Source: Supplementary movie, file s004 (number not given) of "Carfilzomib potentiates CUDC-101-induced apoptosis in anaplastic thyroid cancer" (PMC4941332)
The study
The authors treat human anaplastic thyroid cancer cell lines with carfilzomib (a proteasome inhibitor) and CUDC-101 (an inhibitor of histone deacetylases, EGFR and HER2), singly and together, and test what this does to growth, the cell cycle and survival.

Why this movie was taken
It is one of a set comparing 8505c cells (BRAF V600E, EGFR and TP53 mutations) in vehicle, carfilzomib (6 nM), CUDC-101 (0.8 µM), or both drugs at those doses. The frames carry no label; from the file order this is most likely the two-drug combination, but CUDC-101 alone cannot be excluded. Cells were plated on glass-bottomed dishes 24 h before drug was added. Single panel, bright-field, no fluorescent marker; 40X objective with a 0.5X magnification changer. One image every 10 min for 48 h after drug addition; each image appears about twice in the file. No clock or scale bar seen.

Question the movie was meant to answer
How do the number, shape and survival of the cells change, if at all, over 48 h in this treatment?

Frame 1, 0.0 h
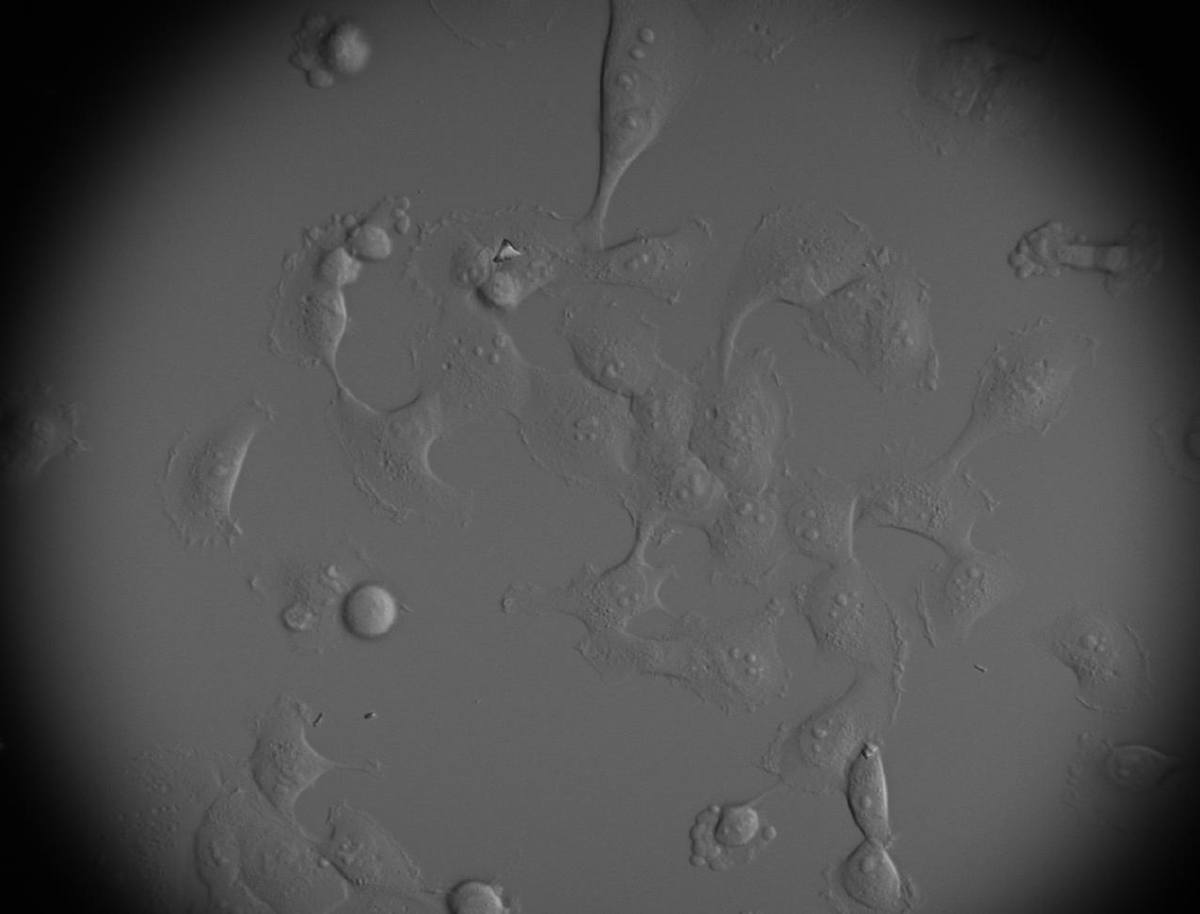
These are 8505c cells, a human anaplastic thyroid cancer line that grows as a loose, migratory sheet. BRAF V600E keeps MAPK growth signalling on, and mutant p53 weakens a brake on division. Such cells normally crawl by extending actin-rich lamellipodia, round up to divide, then respread. The treatment is probably carfilzomib plus CUDC-101, though it could be CUDC-101 alone. Carfilzomib blocks the proteasome, so unwanted proteins and cell-cycle regulators accumulate; CUDC-101 inhibits histone deacetylases, altering gene expression, and also blocks EGFR and HER2. The test is whether the cells keep dividing, change shape or die over 48 h.

At drug addition most cells look viable: they are flat and well attached, with ruffled leading edges, concave trailing edges under tension, and thin processes reaching neighbours. Prominent nucleoli within their nuclei suggest active ribosome production. The crescent-shaped cell in the close-up has the broad front and smooth rear of a polarised, probably migrating cell. The smooth, spherical cell nearby may have rounded for mitosis, but no chromosomes are resolved, so detachment or early death remains possible. A few cells are already shrunken and surrounded by blebs, probably dying; this early, that is more likely background loss than a drug effect.

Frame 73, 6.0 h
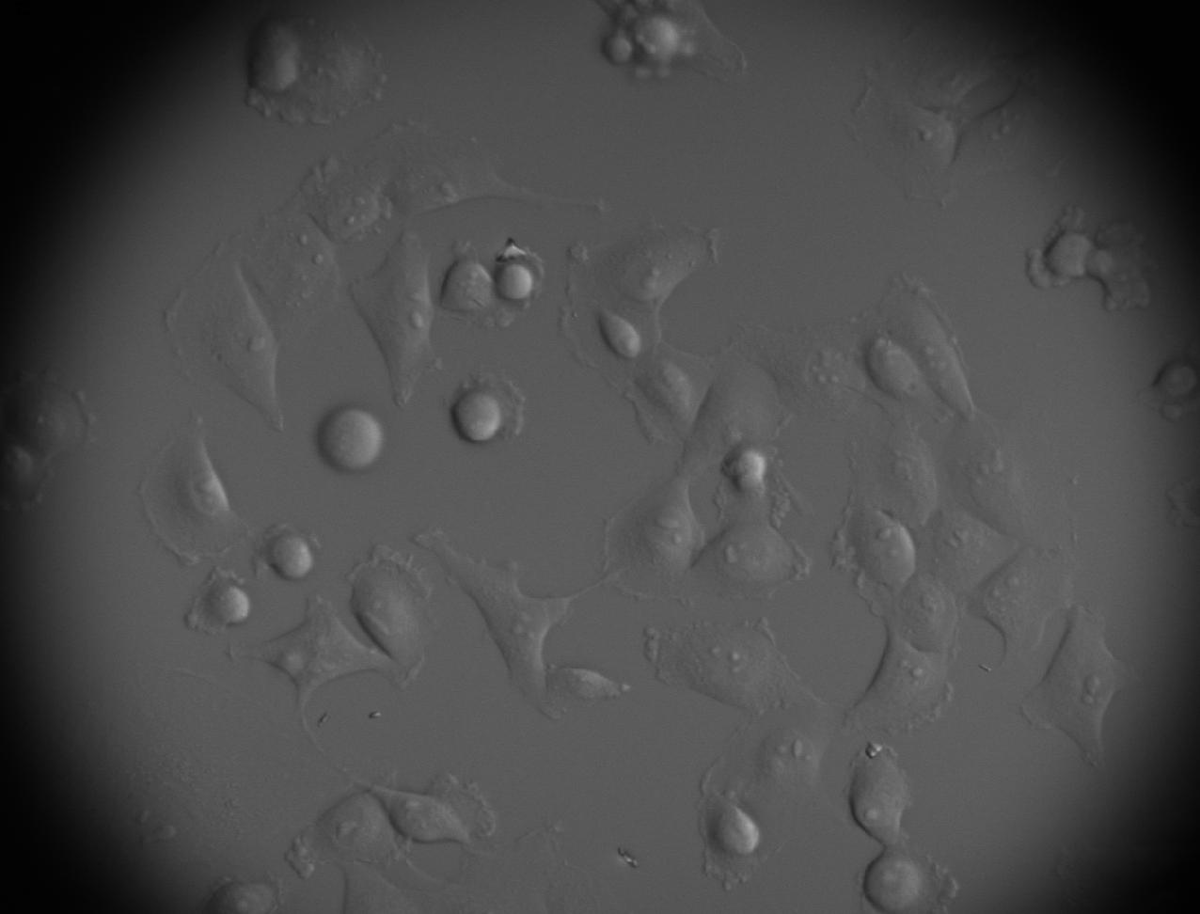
The cells are still crawling and dividing, so the treatment has not yet stopped the cell cycle. The smooth sphere seen at drug addition cleaved in two by about 0.4 h, so it was already in mitosis. Two cells on the far side of the cluster then rounded and cleaved at about 1.6 and 2.3 h, after roughly 1 h and 0.5 h as spheres, and most of those daughters flattened over the next 1-2 h. Separating chromosomes and leaving mitosis require the proteasome to destroy securin and cyclin B (PMC7529458). Enough activity therefore probably remained at this dose, or carfilzomib is absent; these cells may have been committed to division before drug took effect.

A cell left the cluster behind a broad lamellipodium, drawing out a thin tail. Between 5 and 6 h it and an elongated neighbour withdrew their processes and rounded. The neighbour, now a large smooth sphere, is probably entering mitosis; the migrating cell keeps a ruffled fringe, so mitosis, loss of adhesion or early death all remain possible. One blebbing cell at the upper field edge may be dying, but widespread death is not visible.

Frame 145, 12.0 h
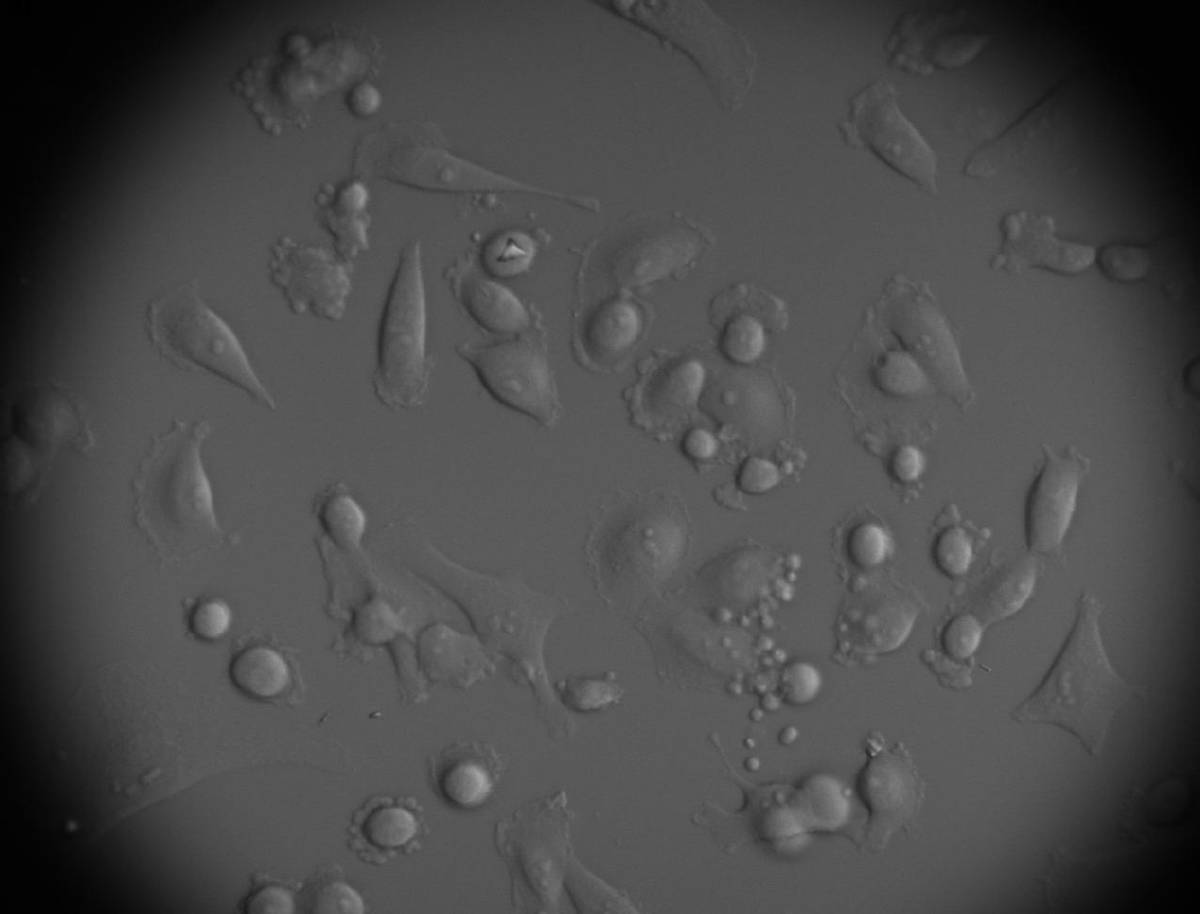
The population is shifting from mainly spread, crawling cells toward contraction and some death. Many cells in the former cluster pulled in their lamellipodia and lost neighbours, becoming spindles or small rounded bodies with bleb-like fringes. Actomyosin contraction and weakened adhesion probably drive this; proteotoxic stress or EGFR/HER2 blockade could contribute.

The cell cycle still runs, but its products fare badly. The elongated neighbour that rounded at about 5.7 h lost its grip, drifted several cell widths, lodged on other cells and cleaved at about 7.8 h, some 2 h after rounding; its daughters then blebbed heavily for about an hour. A second sphere, round from about 7.5 h, cleaved at 8.6-8.7 h, and its daughters stayed small and rounded to 12 h, suggesting poor respreading. Two lower spheres, round since about 6.5 and 9 h, had not divided by 12 h, consistent with delayed mitosis or pre-death rounding. The ruffled migrating cell respread without dividing, so its rounding was reversible.

A blebbed mass drifted in beside the later pair at 11 h, already broken up, and scattered into fragments by 12 h, suggesting apoptosis elsewhere. Fragments around the blebbing upper-edge cell at 7.7-8 h strengthen the suspicion of death there. Several flat cells with nucleoli remain, so the response is uneven, and this movie alone cannot assign it to drug.

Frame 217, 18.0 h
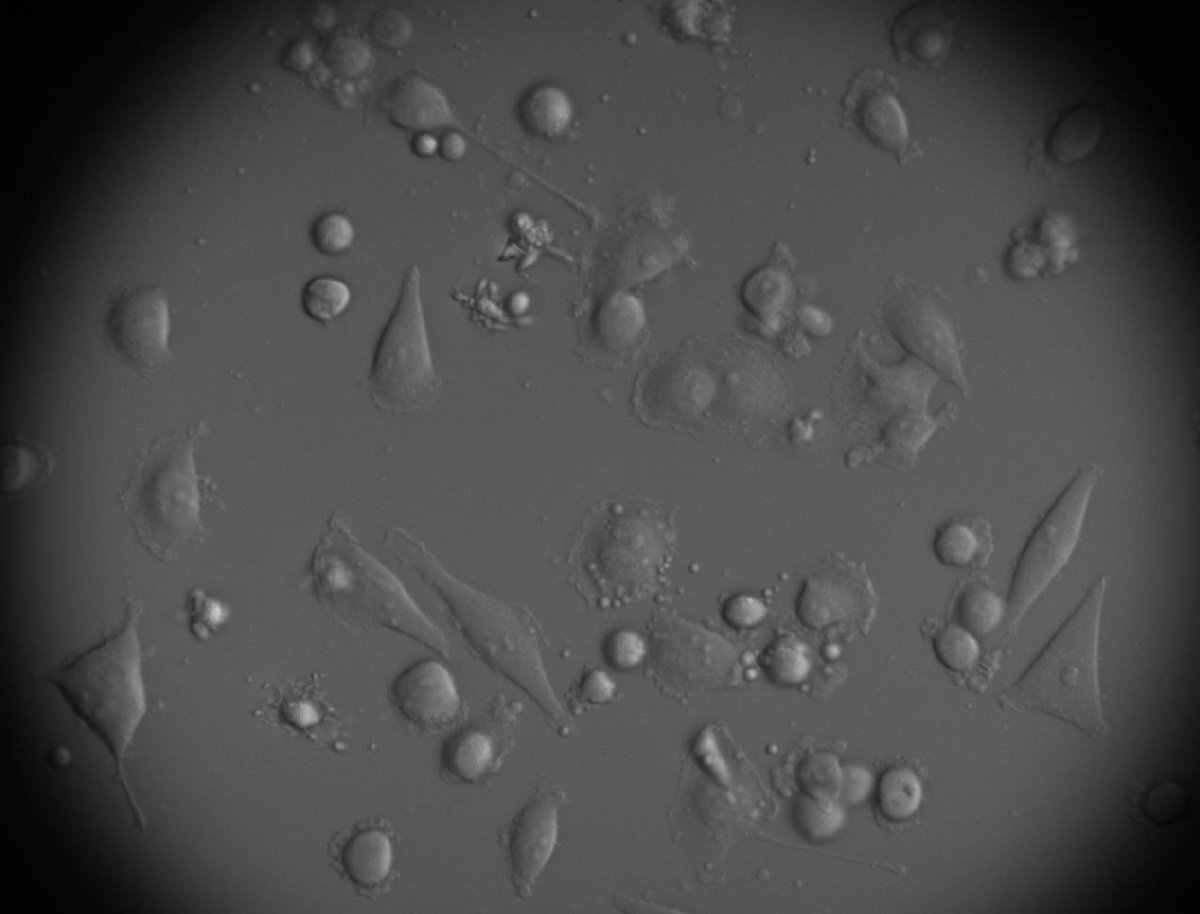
Cell death is now outpacing visible division, and the dying cells follow a recognisable apoptotic course. A flat, angular cell in the upper cluster collapsed into a grape-like mass of blebs between 13.5 and 14 h, then shrank to a small body with spiky remnants. A spread cell in the central group likewise blebbed at about 14.3 h. In apoptosis, caspases cleave ROCK1, and the resulting actomyosin contraction drives such blebbing (PMC8087448); that is probably the mechanism here, though no caspase marker confirms it.

Rounding is not leading to successful mitosis. The two lower spheres, each round for about 5 h or more, broke into several unequal, blebbing lobes from about 13.1 and 14.5 h, without flat daughters; abnormal cleavage after delayed mitosis or apoptosis could explain this. Another sphere respread as a single spindle by 15 h, rounded again by 16 h, blebbed at 17 h and left fragments by 18 h. A fringed sphere stayed round for all 6 h, and no clear new daughter pair appears, suggesting that proliferation has slowed.

Several spindle and triangular cells remain attached, so sensitivity varies. One central cell stays spread despite fragments on it, probably shed by dying neighbours.

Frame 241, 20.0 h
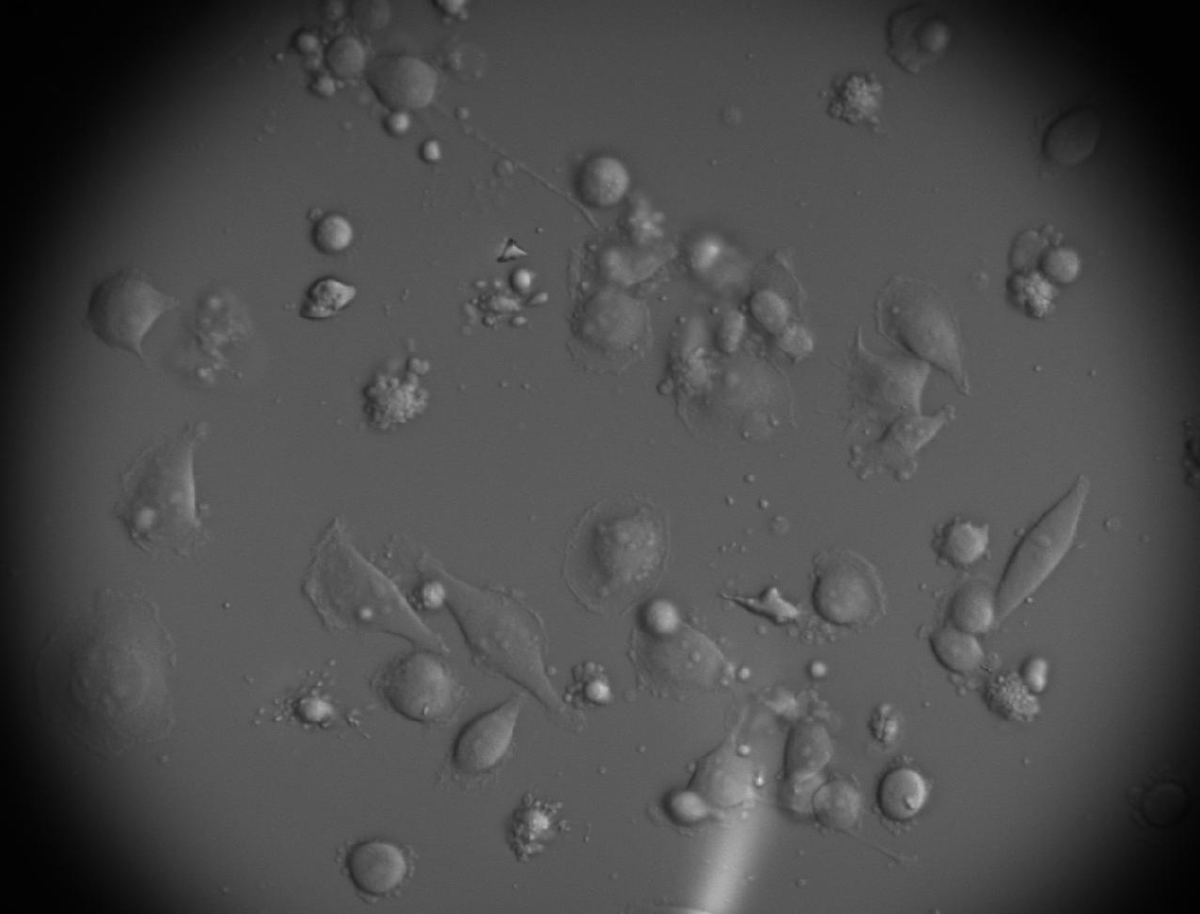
Death is spreading into cells that had looked the most resistant, and each collapses abruptly. Four spread cells became clusters of blebs: one near the upper edge and a spindle in the lower group by 19 h, the large triangular cell beside the right-hand spindle between 19.3 and 19.7 h, and the isolated triangular cell only after 19.7 h. Little warning followed by collapse within tens of minutes suits switch-like caspase activation after slowly accumulating stress, though that is inferred. These cells went from spread to blebbing without a lasting rounded stage, so mitotic arrest need not come first. My earlier reading of "varied sensitivity" may partly be varied timing.

Older dying bodies shrank into spiky remnants, as dehydrated apoptotic corpses do. The angular cell at the left edge lost its tail and became a very thin, broad disc; it may be respreading, or swelling and losing membrane integrity. One rounded cell in the lower group respread as a teardrop. No clear new daughter pair appeared.

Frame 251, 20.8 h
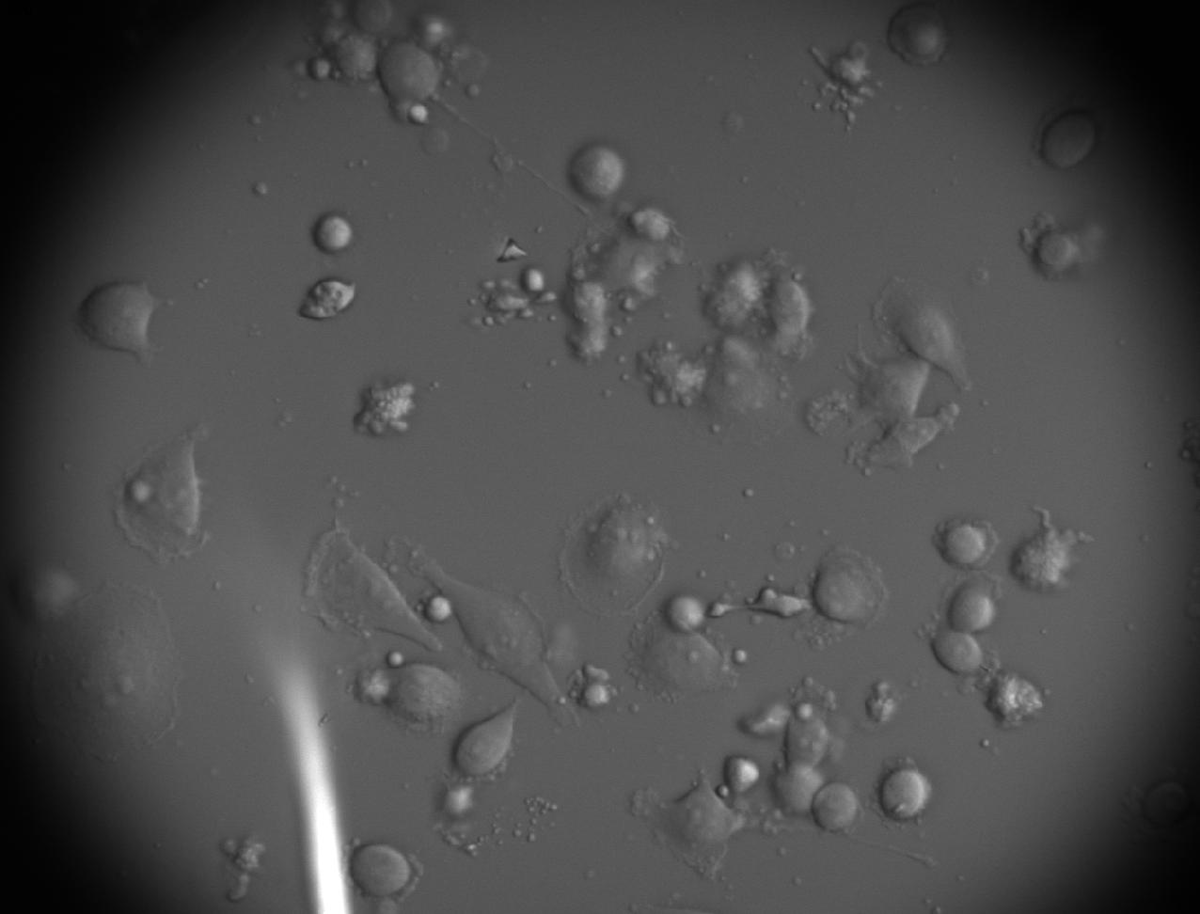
Apoptosis-like collapse has now reached the slender spindle cell on the right, one of the last elongated cells in that group. It kept its smooth, tapered shape through 20.75 h, then was a knot of blebs by 20.83 h, so the change took about 5 min or less. This fits the switch-like death inferred earlier. In the upper cluster, spread cells also lost their thin margins and contracted into blebbed, lumpy bodies over roughly half an hour.

The dead cells are also losing their hold on the substrate. A blebbed corpse below the teardrop-shaped cell separated from a patch of attached fragments by 20.6 h, and the debris beside the left-hand rounded cell drifted away, probably because adhesions had failed.

Some cells remain active: one in the lower group contracted by 20.2 h, then respread with a ruffled fringe by 20.8 h, and two polarised neighbours stayed flat. The very thin disc at the left edge persists, leaving its viability unresolved. No clear new daughter pair appeared.

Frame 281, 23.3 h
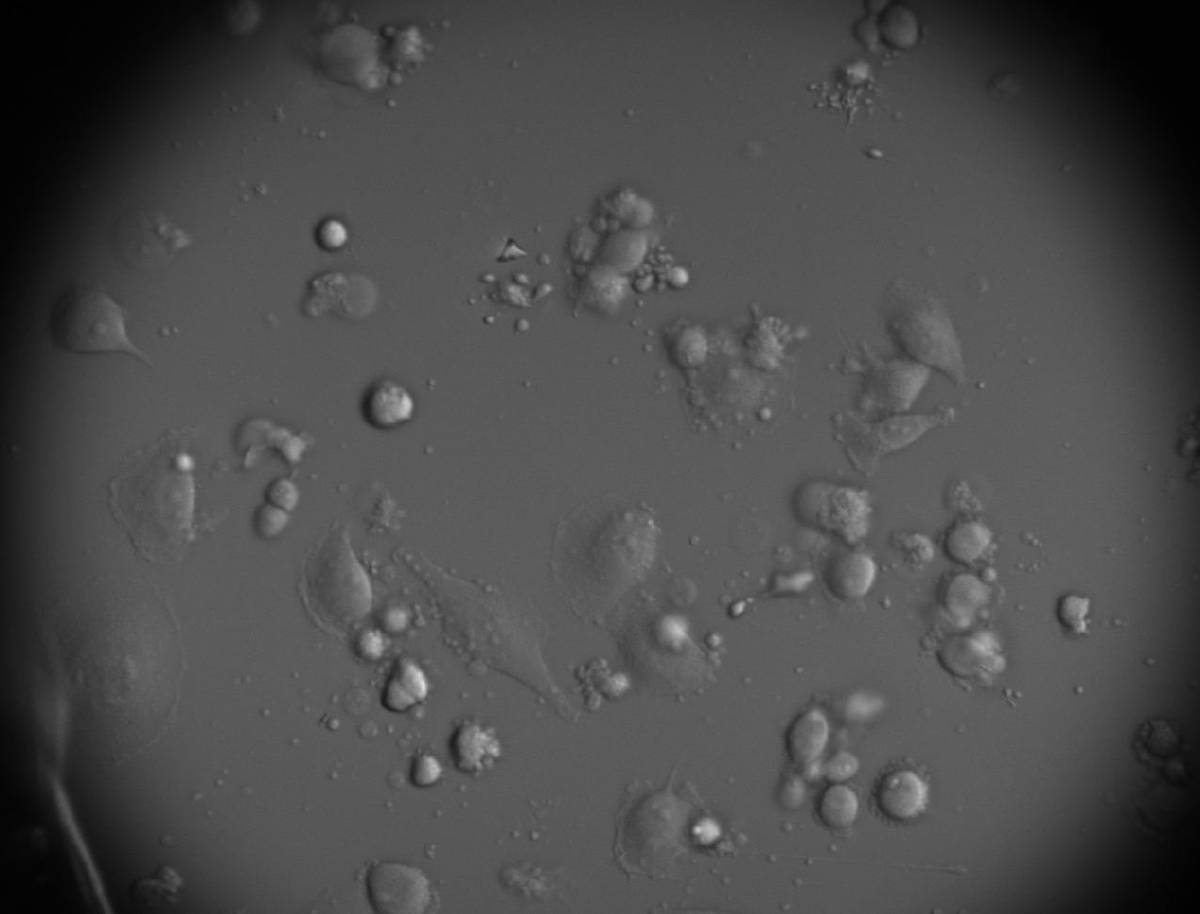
Death continues to reach attached cells, while older corpses enter a later stage. In the lower group, the teardrop cell that had respread and the ruffled cell beside it were both intact at 21.2 h and blebbed masses by 21.7 h, so respreading had not meant rescue. The left polarised neighbour withdrew its tail between 22.9 and 23.3 h, perhaps as adhesions failed, though it is not blebbing.

One cell in the upper cluster emerged from lumpy contraction as a spread triangle by 22.1 h, narrowed, then blebbed again by 23.3 h; my earlier reading of contraction there as death was therefore too simple.

A granular corpse near the small sphere grew a pale blister from about 22.1 h, suggesting water entry and secondary necrosis. The thin left-edge disc keeps its margin and nucleoli, making membrane rupture less likely.

No convincing new division appears: the two-lobed body near the left crescent-shaped cell drifted in as loose cell material.

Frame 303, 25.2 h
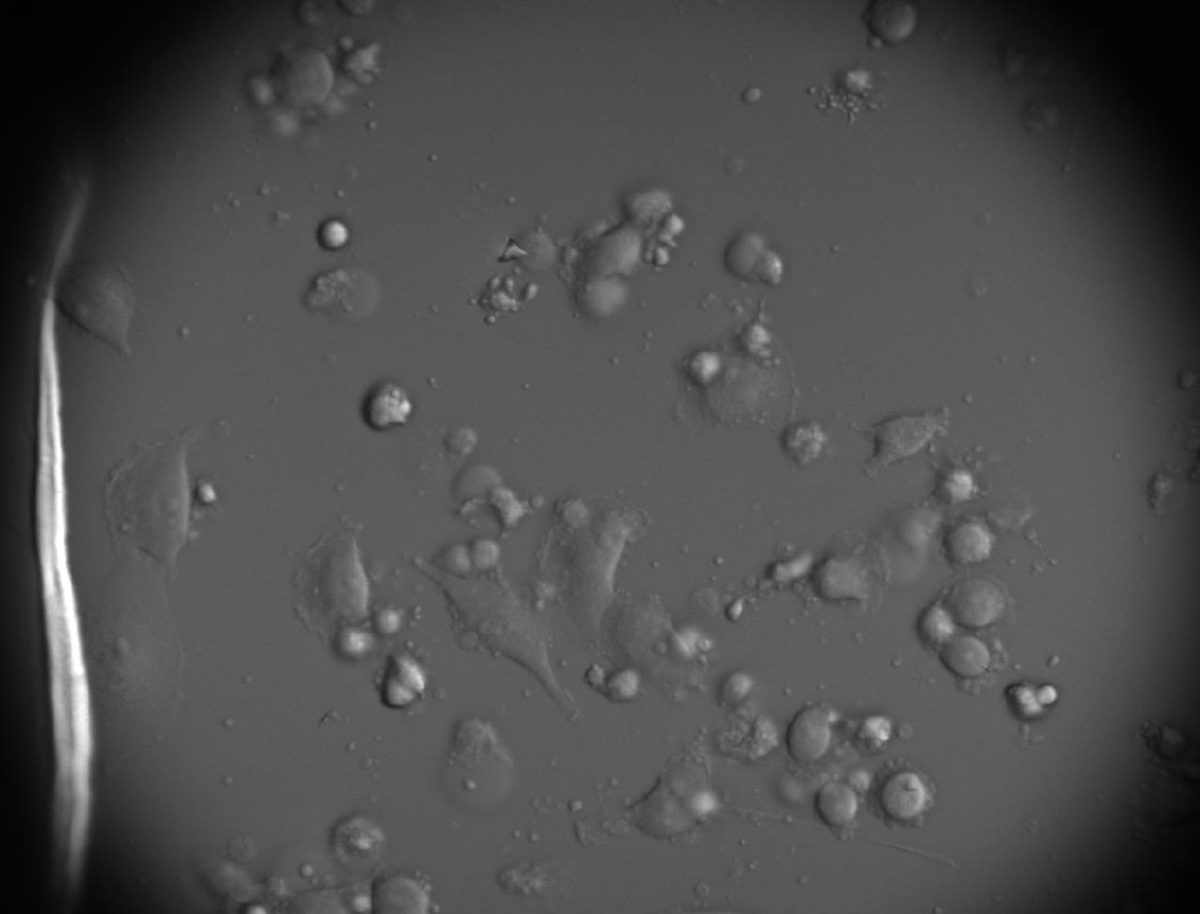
Detachment now accompanies death, so the dish is losing both cells and older corpses. In the right-hand group, the upper spread cell collapsed into blebs by 23.7 h and had lifted out of focus by about 23.9-24.2 h, so its adhesions probably failed soon after it contracted. The fringed spindle beneath it changed shape but is still attached. In the upper centre, a rounded body hung from a thin tether at 24.8 h and was free by 25.2 h; the tether may be a leftover retraction fibre.

A minority still look viable. The left crescent-shaped cell keeps its broad ruffled front and taut rear, the long central spindle stays spread, and the neighbouring disc-shaped cell narrowed into an elongated, polarised form without blebbing, suggesting a working cytoskeleton. The tailed cell near the left edge rounded by 24.2 h, then tapered again, so contraction remains reversible in some cells.

Paired bodies drifted in with loose debris, so they are not evidence of division, and no convincing new one appears.

